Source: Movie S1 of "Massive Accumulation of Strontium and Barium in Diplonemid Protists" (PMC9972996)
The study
The authors grow marine diplonemids, heterotrophic protists with two flagella, as axenic cultures in seawater-based medium and examine the composition of their cell contents by light, Raman and electron microscopy and elemental analysis.

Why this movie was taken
It is part of the basic light microscopy of two species. Clips are shown one after another, with a label below each. The first is Namystinia karyoxenos YPF1621 in bright-field DIC (Olympus BX53, 60x); the last is Lacrimia sp. YPF1808 under polarized light (WITec alpha300 RSA, 60x) and fades to black. The clips between are not known here. No dye or fluorescent marker is mentioned. DIC shows differences in refractive index as relief; between crossed polarizers, birefringent material looks bright on a dark field. White arrows are the authors' and mark places of interest. The text mentions 0.1% formaldehyde added to N. karyoxenos, which has lacunae (membrane-bounded compartments under the cell surface); which clips had it is unsure. Scale bar 10 µm; timing not stated.

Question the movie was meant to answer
What can be seen inside these cells with DIC and polarized light, where is it, and does it move?

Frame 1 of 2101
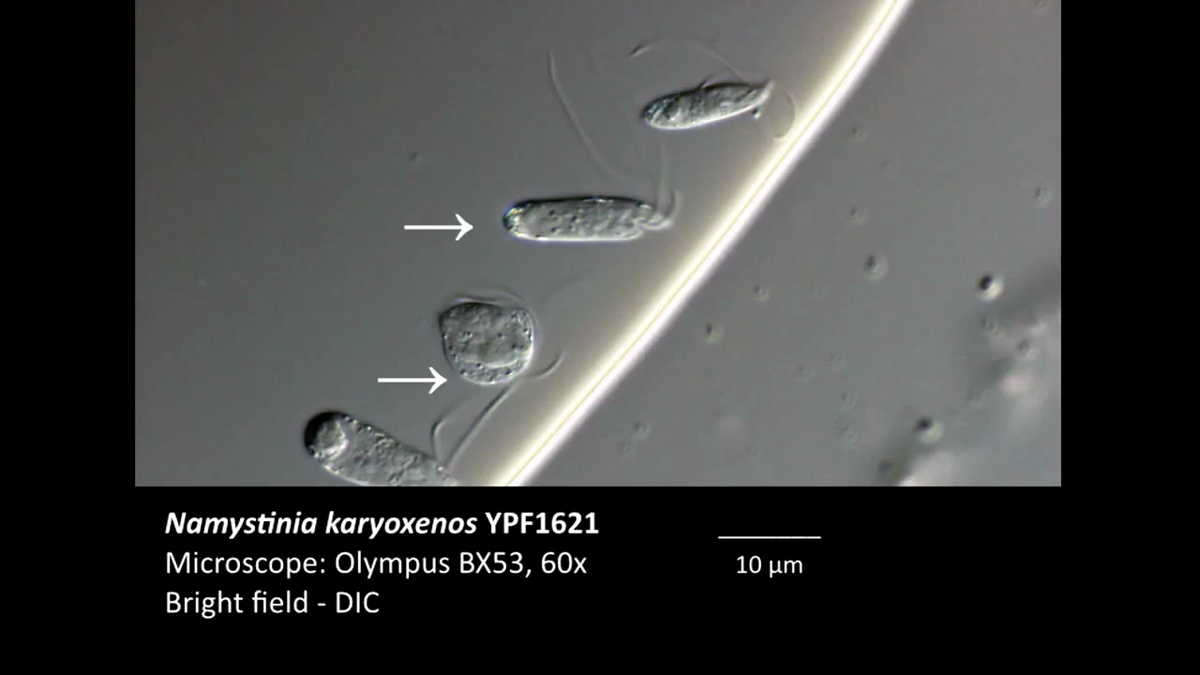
These are *Namystinia* cells, free-living euglenozoans that feed heterotrophically and swim with two flagella. In diplonemids generally, the flagella emerge from a pocket near the front end, and a corset of microtubules beneath the membrane supports a flexible body. Inside lie a nucleus, a large mitochondrion, feeding vacuoles and stores; this species also has lacunae under its surface. DIC shows any inclusion whose refractive index differs from the cytoplasm, but cannot identify it chemically. Polarized light later asks whether some inclusions are ordered enough to be birefringent, as crystals are, and motion would suggest whether they are free in fluid or held in place.

Four cells lie beside a curved interface, probably the edge of the medium or a bubble. Three keep an elongated form, about 12–15 µm long where whole, with long flagella arising at one end. The fourth is rounded, about 9 µm across, either contracted, stressed or seen end-on. All contain small refractile granules, and in the rounded cell many sit toward the periphery, including a crescent outside a smoother central region that may be a vacuole or nucleus. The lowest cell has a large round body, probably a vacuole, at the end away from its flagella. The arrows pick out the end of one elongated cell and the granular crescent. A single frame cannot show whether granules move or whether the cells were treated with formaldehyde.

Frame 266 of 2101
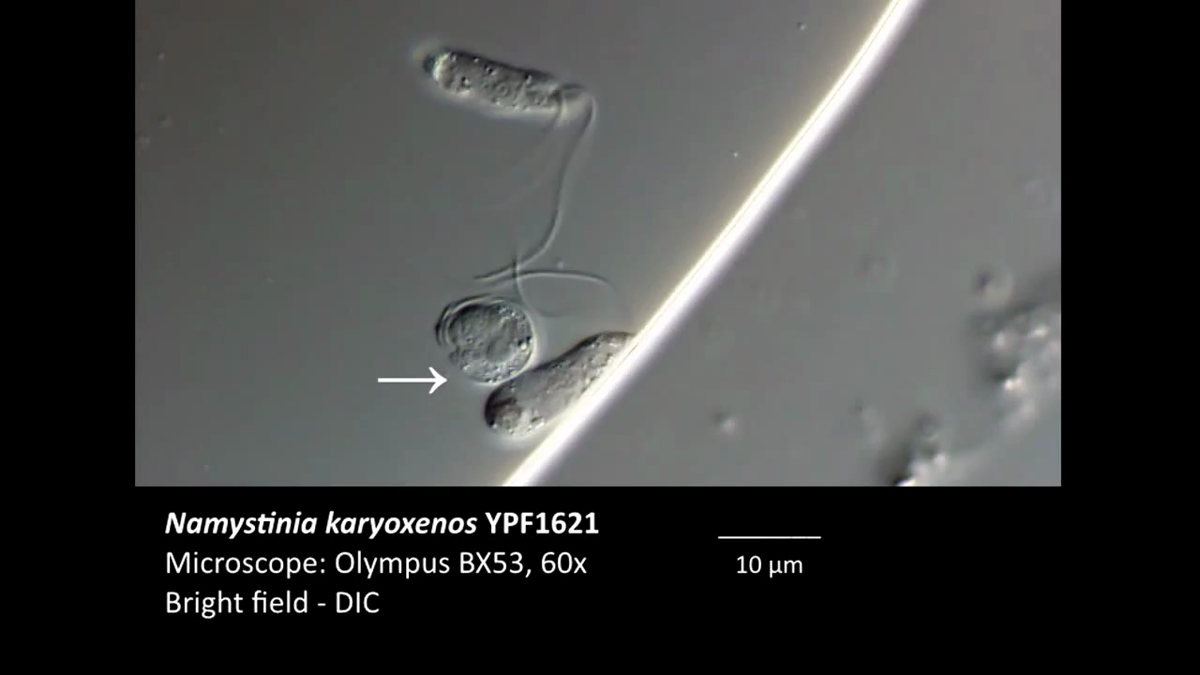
These *Namystinia* cells are alive and motile, so this clip does not show fully fixed material, although a low formaldehyde dose cannot be excluded. The elongated cell that was arrowed contracts to a compact form about 8–9 µm across several times, extending to a rod between contractions and turning around. At roughly twice its elongated width, that shape is hard to explain as an end-on view; it fits the reversible euglenoid-like deformation known in diplonemids. A granule cluster stays at the end opposite its flagella. One neighbour leaves along the interface.

The rounded cell stays put with active flagella, and the fine granules in its peripheral crescent, with a second patch on the opposite flank, rearrange from moment to moment while its interior hardly changes. That is jiggling inside peripheral compartments, probably Brownian motion in fluid and possibly in lacunae. The crescent's sharp inner boundary comes and goes as the focus shifts. In the lowest cell, bright granules line up in a row just beneath the surface, again where lacunae would lie, and others flank its round rear body. It then swings round and advances along the interface.

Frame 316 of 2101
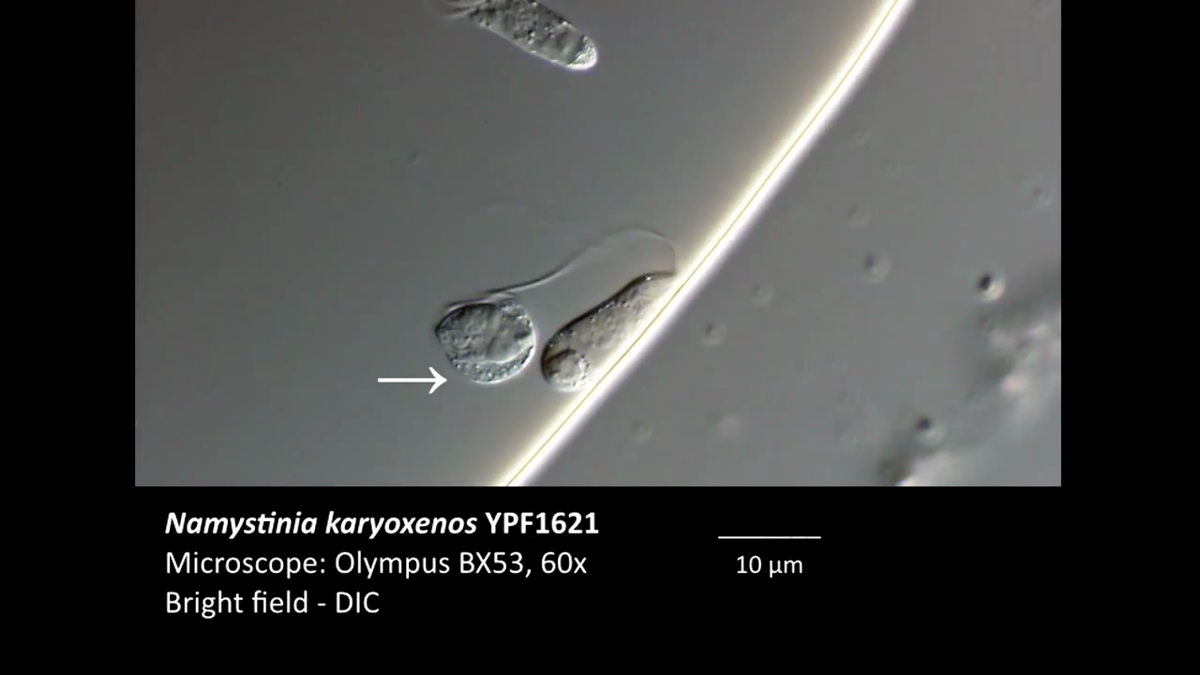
The rounded cell again shows a crescent of granules at the arrowed edge, separated by a sharp curved boundary from the smoother interior. Its return on the same side as the focus shifts supports a persistent peripheral compartment, perhaps a lacuna or a large granule-filled vacuole, rather than granules scattering through the cytoplasm and regrouping. The jiggling already seen in this crescent fits such a fluid-filled space, although no single granule can be followed here. The cell stays in place while its flagella, bent along its surface, keep waving.

The elongated cell remains rod-shaped and swings round, its flagellated end leading it out of view and its granule-bearing end trailing, so this turn needs no contraction. The lowest cell glides about 7 µm along the interface, probably driven by its flagella. Its rear body, roughly 4–5 µm across, travels with it and now shows granular contents, which strengthens the idea of a posterior vacuole that holds material in place.

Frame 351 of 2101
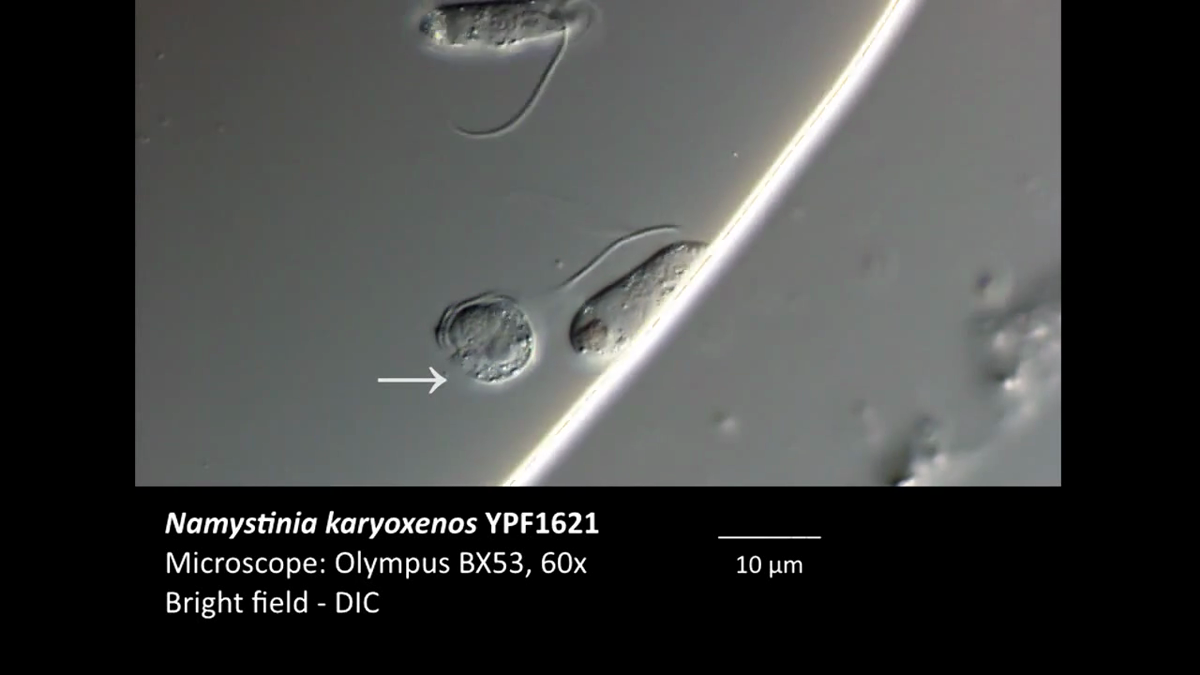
The granules in the rounded *Namystinia* cell keep changing places within the peripheral crescent and in the patch on the opposite flank, while the smoother interior and the outline stay nearly constant. Focus blurs the crescent's boundary, but a focus change alone would alter the interior as well, so the granules probably jiggle in fluid behind a membrane. The cell stays put, with flagella apparently wrapped along its edge.

The elongated cell reverses its heading by pivoting, with the flagellated end sweeping through roughly half a turn and bringing the cell back into view, so it was not departing as I suggested. It looks shorter and wider mid-turn, which suggests transient bending or contraction, although tilt and cropping contribute.

The lowest cell advances about 4 µm along the interface without an obvious shape change. A long filament arches back from its front and shifts with it while keeping nearly the same curve, so it is probably this cell's trailing flagellum rather than the rounded cell's. Its rear body moves along at the same end, again suggesting a confined compartment.

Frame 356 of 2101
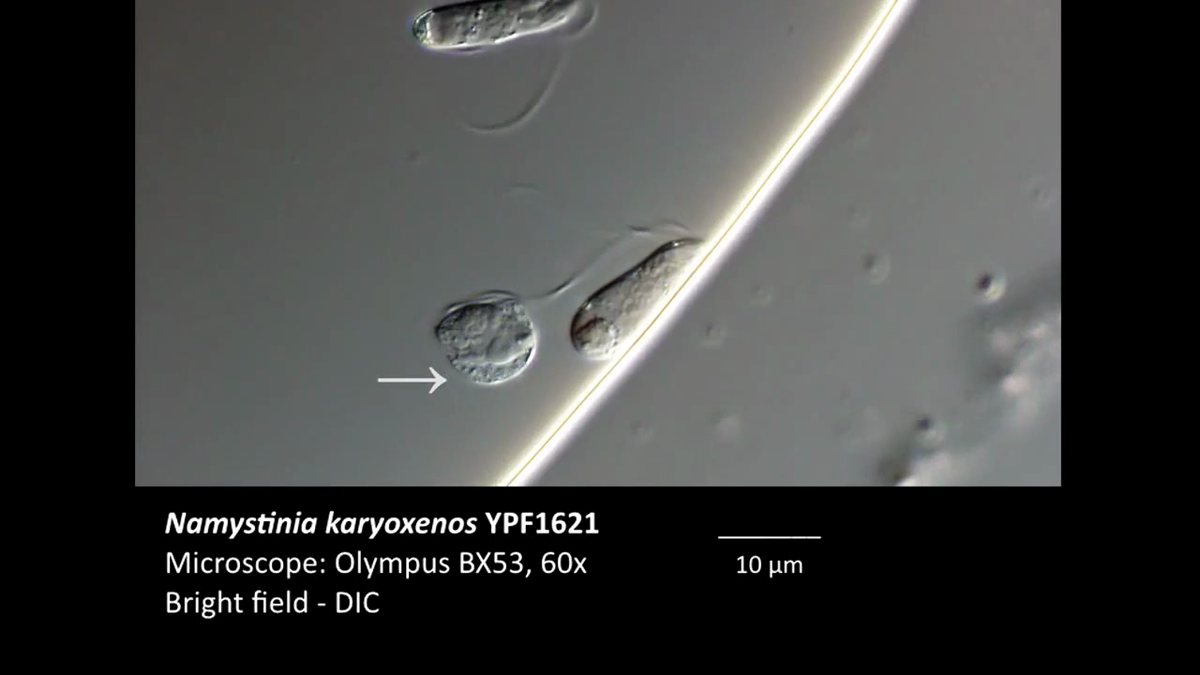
The three *Namystinia* cells hold nearly the same positions and shapes over these few frames, and most of the new detail comes from a focus change that cuts through their compartments at another depth. In the rounded cell, a sharp curved boundary again separates fine granules at the arrowed edge from the smoother interior. Its return at the same place supports a persistent membrane-bounded compartment over granules regrouping, although its identity as a lacuna or vacuole stays open.

The lowest cell's rear body now shows a rounded outline with granules near its rim, as expected of a vacuole with contents. The elongated cell likewise has a clearer pocket with refractile material at the end away from its flagella.

The long filament can now be traced almost to the rounded cell's edge, close to its wrapped flagella. My assignment of it to the lowest cell is therefore uncertain; it may belong to the rounded cell. With the focus changing, this interval adds nothing to the granule jiggling already seen.

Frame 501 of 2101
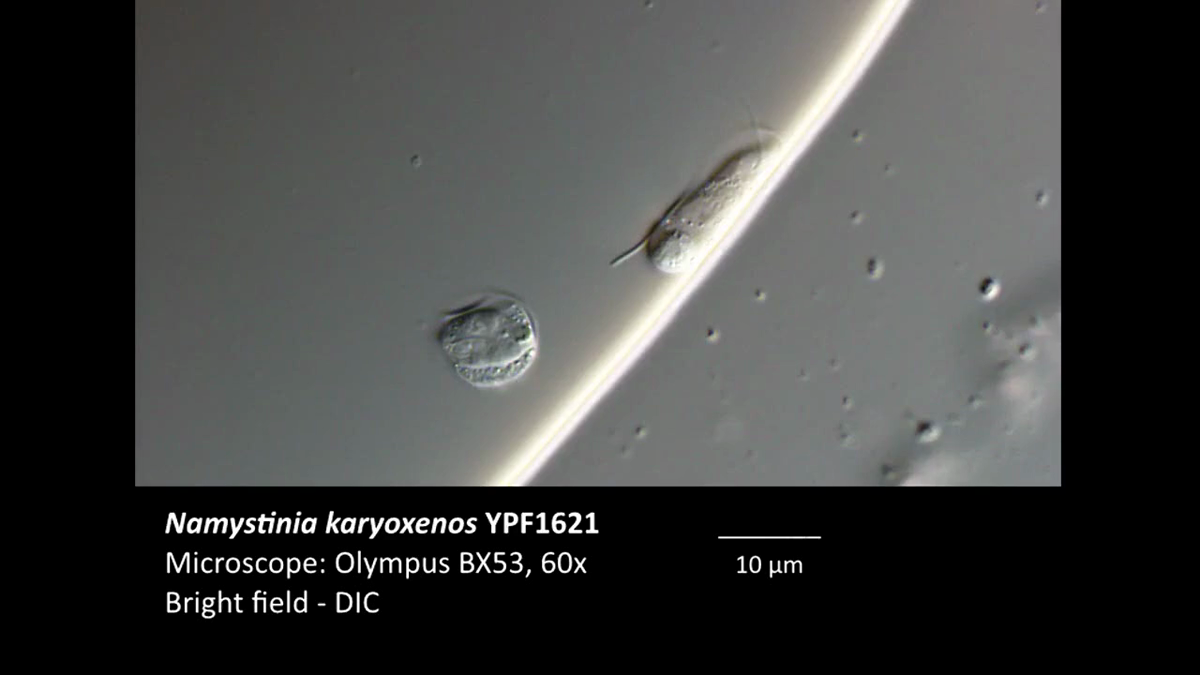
The rounded *Namystinia* cell shows the clearest movement of its contents: fine granules swarm in the peripheral crescent, in a patch on the opposite flank and in a small corner near the wrapped flagella, while the interior, its few isolated granules and the cell outline stay almost fixed. The pattern in each pocket is already largely new from one moment to the next, yet the swarm never crosses the curved boundary. During the long stretch of steady focus, neither refocusing nor rolling explains this; Brownian motion of particles in fluid-filled, membrane-bounded compartments does. Their place under the surface fits lacunae, though the movie does not identify them.

The lowest cell glides about 11 µm along the interface at a fairly steady pace, keeping its rod shape, so flagella rather than body contraction probably drive it. The long filament moves with this cell and separates from the rounded one, lying along the flank and ending a few micrometres behind, so it is this cell's trailing flagellum. Its round rear body, 4–5 µm across, travels with it, and a small glinting group beside that body also shifts. The other elongated cell keeps turning, then leaves view.

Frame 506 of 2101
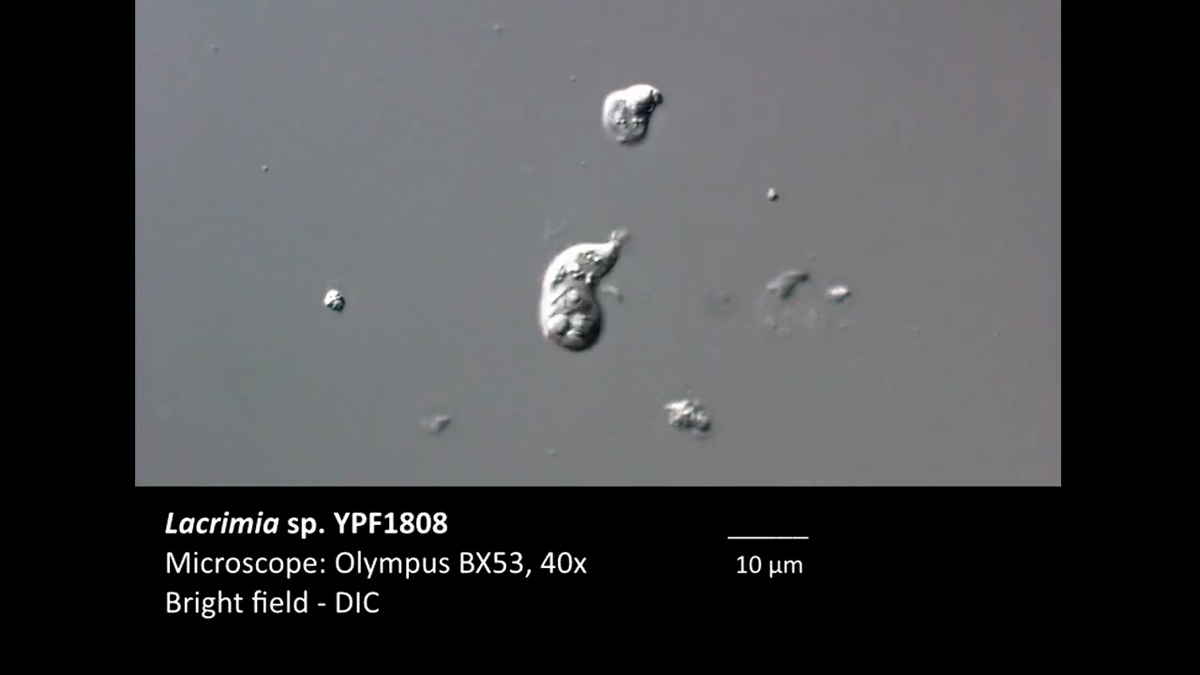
The movie cuts to a second diplonemid, *Lacrimia*, so the new shapes and contents reflect a different species rather than a change in the *Namystinia* cells. The larger cell is a bent teardrop, about 14 µm from end to end and 7–8 µm across its broad part, tapering to a narrow neck with a small tuft. Its curve suggests the same flexible surface, but bending has yet to be seen here. The tuft and faint filaments beside the cell may be parts of flagella, though attached debris is possible, so I cannot yet say which end is the front.

Its contents look regionally sorted: several smooth, rounded bodies about 2–3 µm wide fill the broad end, probably vacuoles or large reserves, while smaller refractile granules crowd toward the neck. A compact neighbour, about 7–8 µm across, also holds granules. Neither cell visibly moves in this brief opening, so inclusion mobility cannot be judged, and DIC alone cannot show whether any are crystalline.

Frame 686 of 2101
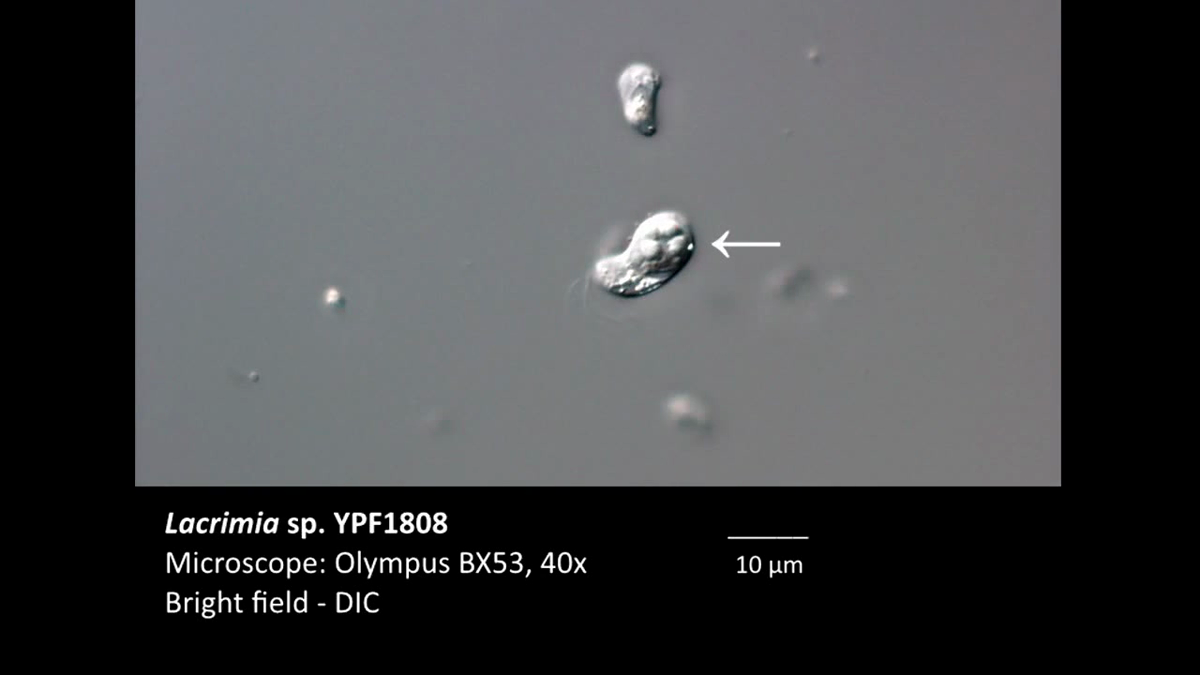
The larger *Lacrimia* cell is alive and spins on the spot, making more than three full turns in one direction while staying bent in the same sense and shifting several micrometres. Fine filaments, probably beating flagella, extend from the narrow end, which makes that end the likely front. The tuft I saw there stays behind when the cell turns, so it is debris. The narrow half hooks and straightens, as a flexible microtubule-supported surface allows. The smaller neighbour changes from compact and bent to a tapered form about 9 µm long, though tilt may contribute.

Through all these turns the smooth rounded bodies stay in the broad rear half and the small granules mostly in the narrow half, so the contents remain sorted. Straight, needle-like lines near the waist, seen in several turns, move with the cell; this strain's vacuoles are known to hold needle-like crystals and its front half lipid droplets (PMC10653844). The arrowed glint at the broad end's margin returns whenever the cell points about the same way, suggesting a particle held in place whose brightness depends on orientation. A birefringent crystal would do this, but so could strong refraction, and no free movement is shown.

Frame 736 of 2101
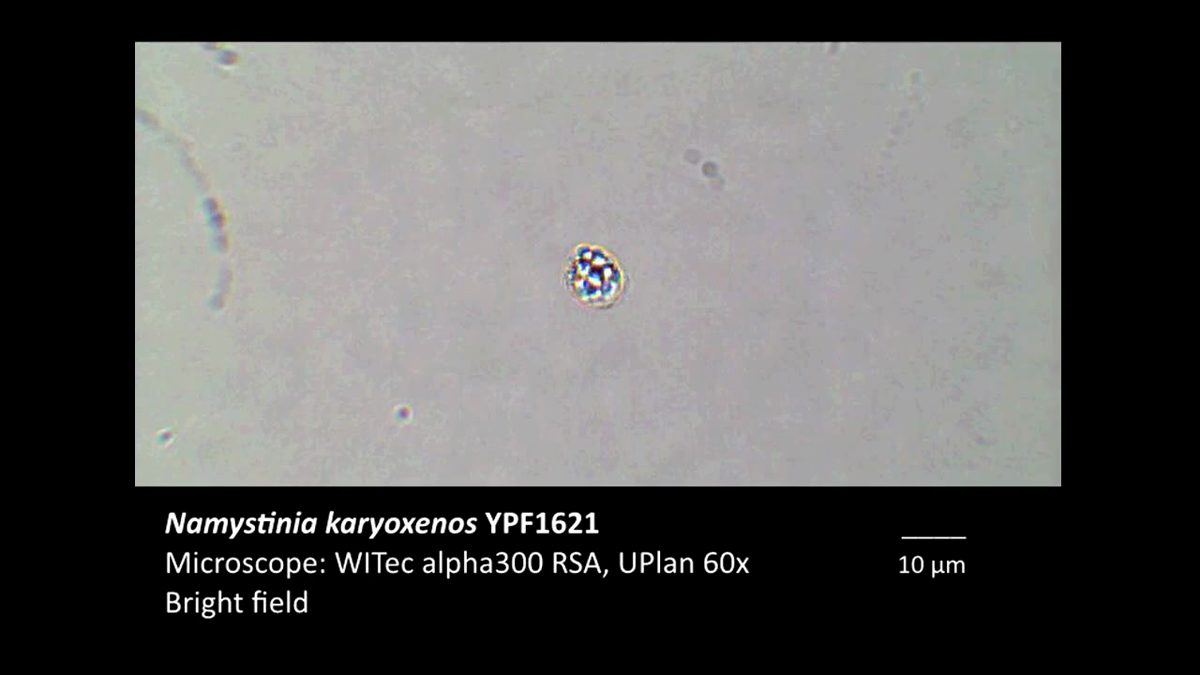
The movie returns to *Namystinia*, now in plain bright field on the Raman microscope, so this is another preparation and not a change in the *Lacrimia* cells. Those appear held on a still image, so their lack of motion says nothing about whether the arrowed glint is mobile.

This *Namystinia* cell is round, about 9–10 µm across, and holds two kinds of inclusion. Strongly refracting bodies, each roughly 1–2 µm, fill much of the interior; they must differ markedly in refractive index from their surroundings, as lipid droplets or other dense reserves would. Much finer granules crowd a pocket against one flank, close to the surface, which resembles the granule-filled crescent of the earlier rounded cell. Whether either kind is birefringent remains untested.

No flagella can be resolved. The cell may be contracted, seen end-on, or immobilised, perhaps with formaldehyde; one frame cannot decide, nor show whether the contents move.

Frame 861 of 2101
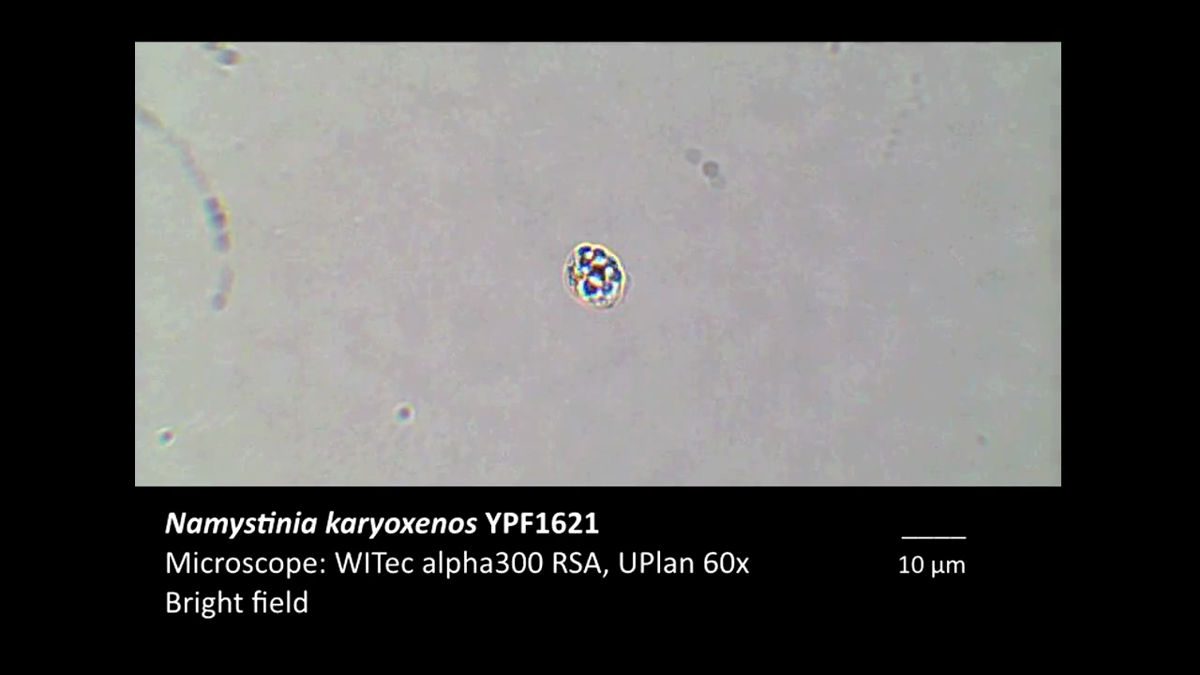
This *Namystinia* cell keeps fine granules in continual motion while the rest of it stays still. In the pocket along one flank, about 3–4 by 6 µm, the granules change arrangement from moment to moment, and small groups stir weakly elsewhere near the margin. The large dense bodies keep their positions and contrast throughout, so rolling of the cell or a focus change cannot explain the flank's activity. Fine particles jiggling by Brownian motion in a fluid-filled peripheral compartment explain it, as in the rounded cell of the first clip, and the motion stays within the pocket. No single granule can be followed along a path.

The large bodies look fixed, as droplets packed in cytoplasm would be. The cell remains rounded, about 9–10 µm across, and neither swims nor visibly reshapes, apart from a slight shift as the clip ends. It may be immobilised, perhaps with formaldehyde, or resting or stuck to the glass; no flagella resolve to separate these options. Brownian jiggling would continue in any of these states, so it does not show that the cell is alive.

